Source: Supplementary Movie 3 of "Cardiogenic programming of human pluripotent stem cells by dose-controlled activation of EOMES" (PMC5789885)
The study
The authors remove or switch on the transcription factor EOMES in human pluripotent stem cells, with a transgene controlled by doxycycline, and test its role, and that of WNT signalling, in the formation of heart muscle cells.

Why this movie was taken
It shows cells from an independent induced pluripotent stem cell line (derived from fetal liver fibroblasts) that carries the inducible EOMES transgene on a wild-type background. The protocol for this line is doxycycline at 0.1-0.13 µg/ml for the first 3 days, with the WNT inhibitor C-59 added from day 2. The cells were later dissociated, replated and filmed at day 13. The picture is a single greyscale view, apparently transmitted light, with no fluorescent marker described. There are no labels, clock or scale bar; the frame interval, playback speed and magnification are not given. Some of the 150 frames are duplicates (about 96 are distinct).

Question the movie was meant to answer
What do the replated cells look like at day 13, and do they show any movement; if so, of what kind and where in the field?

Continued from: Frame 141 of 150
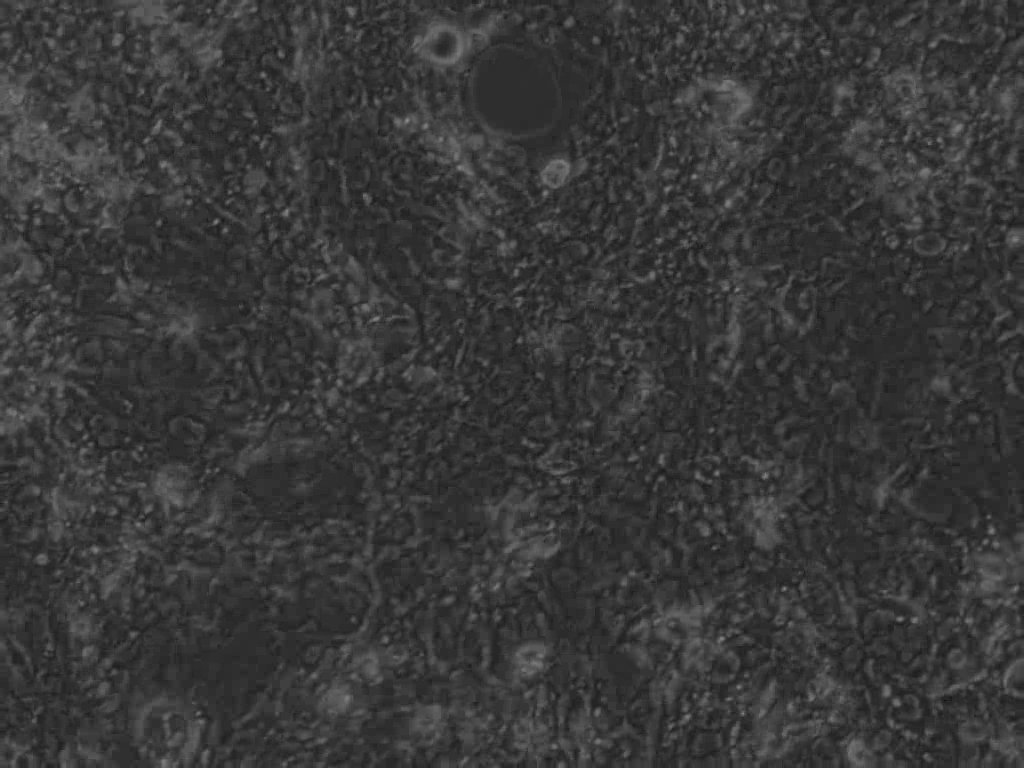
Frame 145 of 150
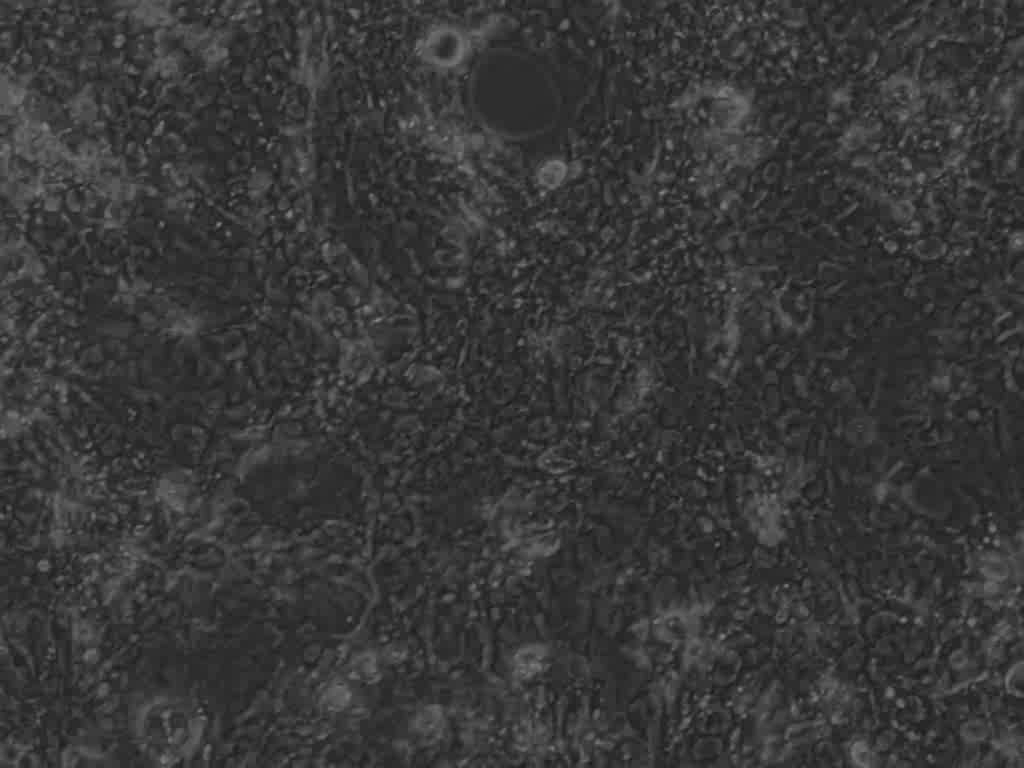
The tissue around the smooth patch relaxes, completing the beat. The ring-shaped body moves back toward the patch while the small bright body on the other side also returns, and the stretched patch recovers its resting shape. By frame 145 almost all of the displacement has gone and the cells sit close to where they were before the beat. The direction matters: the bodies were apart while the surrounding tissue was shortened, so their coming together is release and not a second pull.

The cells reach rest at slightly different moments. The bright body first swings a little farther outward before it comes back, so part of the tissue probably stays shortened while its neighbours let go. Elastic recoil of stretched cells, junctions and adhesions would drive the return once calcium has been cleared.

This is the fifth beat that can be followed from pull to recoil: two in the first region and one in each of the other three. The onsets lie 30-35 frames apart throughout. That supports a fairly regular spontaneous rhythm in a coupled cardiomyocyte layer, although the rate per second is unknown and the regions were never seen together.

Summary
EOMES drives pluripotent cells toward mesendoderm and activates MESP1 in other work (PMC10622880), and later WNT inhibition favours the heart lineage. Cardiomyocytes made this way fire spontaneously; calcium entry and release shorten their sarcomeres, and junctions pass force and excitation to neighbours.

By day 13 the replated cells had rebuilt a dense, uneven, attached layer in every area seen sharply, and every one of these areas contracted. Five beats can be followed, starting at frames 5 and 37 in the first region, 71-72 in the second, 101-102 in the third and 133 in the last. Each time the tissue moved within a frame or two across nearly the whole view, was fully shortened about four frames later, held for a few frames and relaxed over about four to six. Granular tissue converged on local foci, while smooth patches were stretched or hardly moved. Dish movement hid the cells around frames 49-55, 84-90 and 114-122. Frame numbers are the only times available.

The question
The replated cells form a nearly continuous granular layer with smoother patches, elongated cells and scattered rounded bodies (frames 1, 56, 91, 145). They beat: brief contractions, each followed by recoil, recur 30-35 frames apart with still tissue between. Movement spreads over almost the entire field in all four regions, but its size and direction vary from place to place. The granular tissue moves most clearly, whereas the smooth patch with the rounded body and strands in the first region barely shifts. The first region's two beats have nearly identical displacement patterns, so the same cells act in the same order each time. Beating is close to synchronous within each view. Synchrony between regions is suggested by the steady spacing, but no two regions were seen together. The rate per second cannot be given, and without a marker or an uninduced control the movie proves neither cardiomyocyte identity nor dependence on EOMES.

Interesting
1. In the first, third and last regions the tissue is drawn one way and then reverses within two or three frames of onset. Neighbours probably reach full force at slightly different times. In other stem-cell-derived cardiomyocyte sheets a spreading excitation starts contraction at several sites (PMC7511828). Confidence is high for the reversal and moderate for the cause. Fast calcium or voltage imaging with motion tracking, spontaneously and during pacing, would separate conduction delay from uneven force.

2. The round smooth patch in the last area lengthens by about 4% when its neighbours shorten and recovers when they relax (frames 133-145), so it is passive and compliant. It could be a fluid-filled dome under a transporting epithelium, and EOMES also promotes definitive endoderm in other work (PMC10622880); one thin cell or an opening rimmed by cells is equally possible. Confidence is high for the stretch and low for identity. Confocal z-stacks with membrane dye, plus SOX17, FOXA2 and E-cadherin staining, would test it.

3. The ring-shaped bodies are towed by the beat and return with it, so they are probably attached and report their neighbours' pull. They may be vesicles or swollen, dying cells left from replating. Confidence is high that they are attached and low for identity. Annexin V and a membrane-impermeant DNA dye would test for death. Troponin T and connexin 43 staining of the tissue that moves and the patches that do not would show where the coupled cardiomyocytes lie.

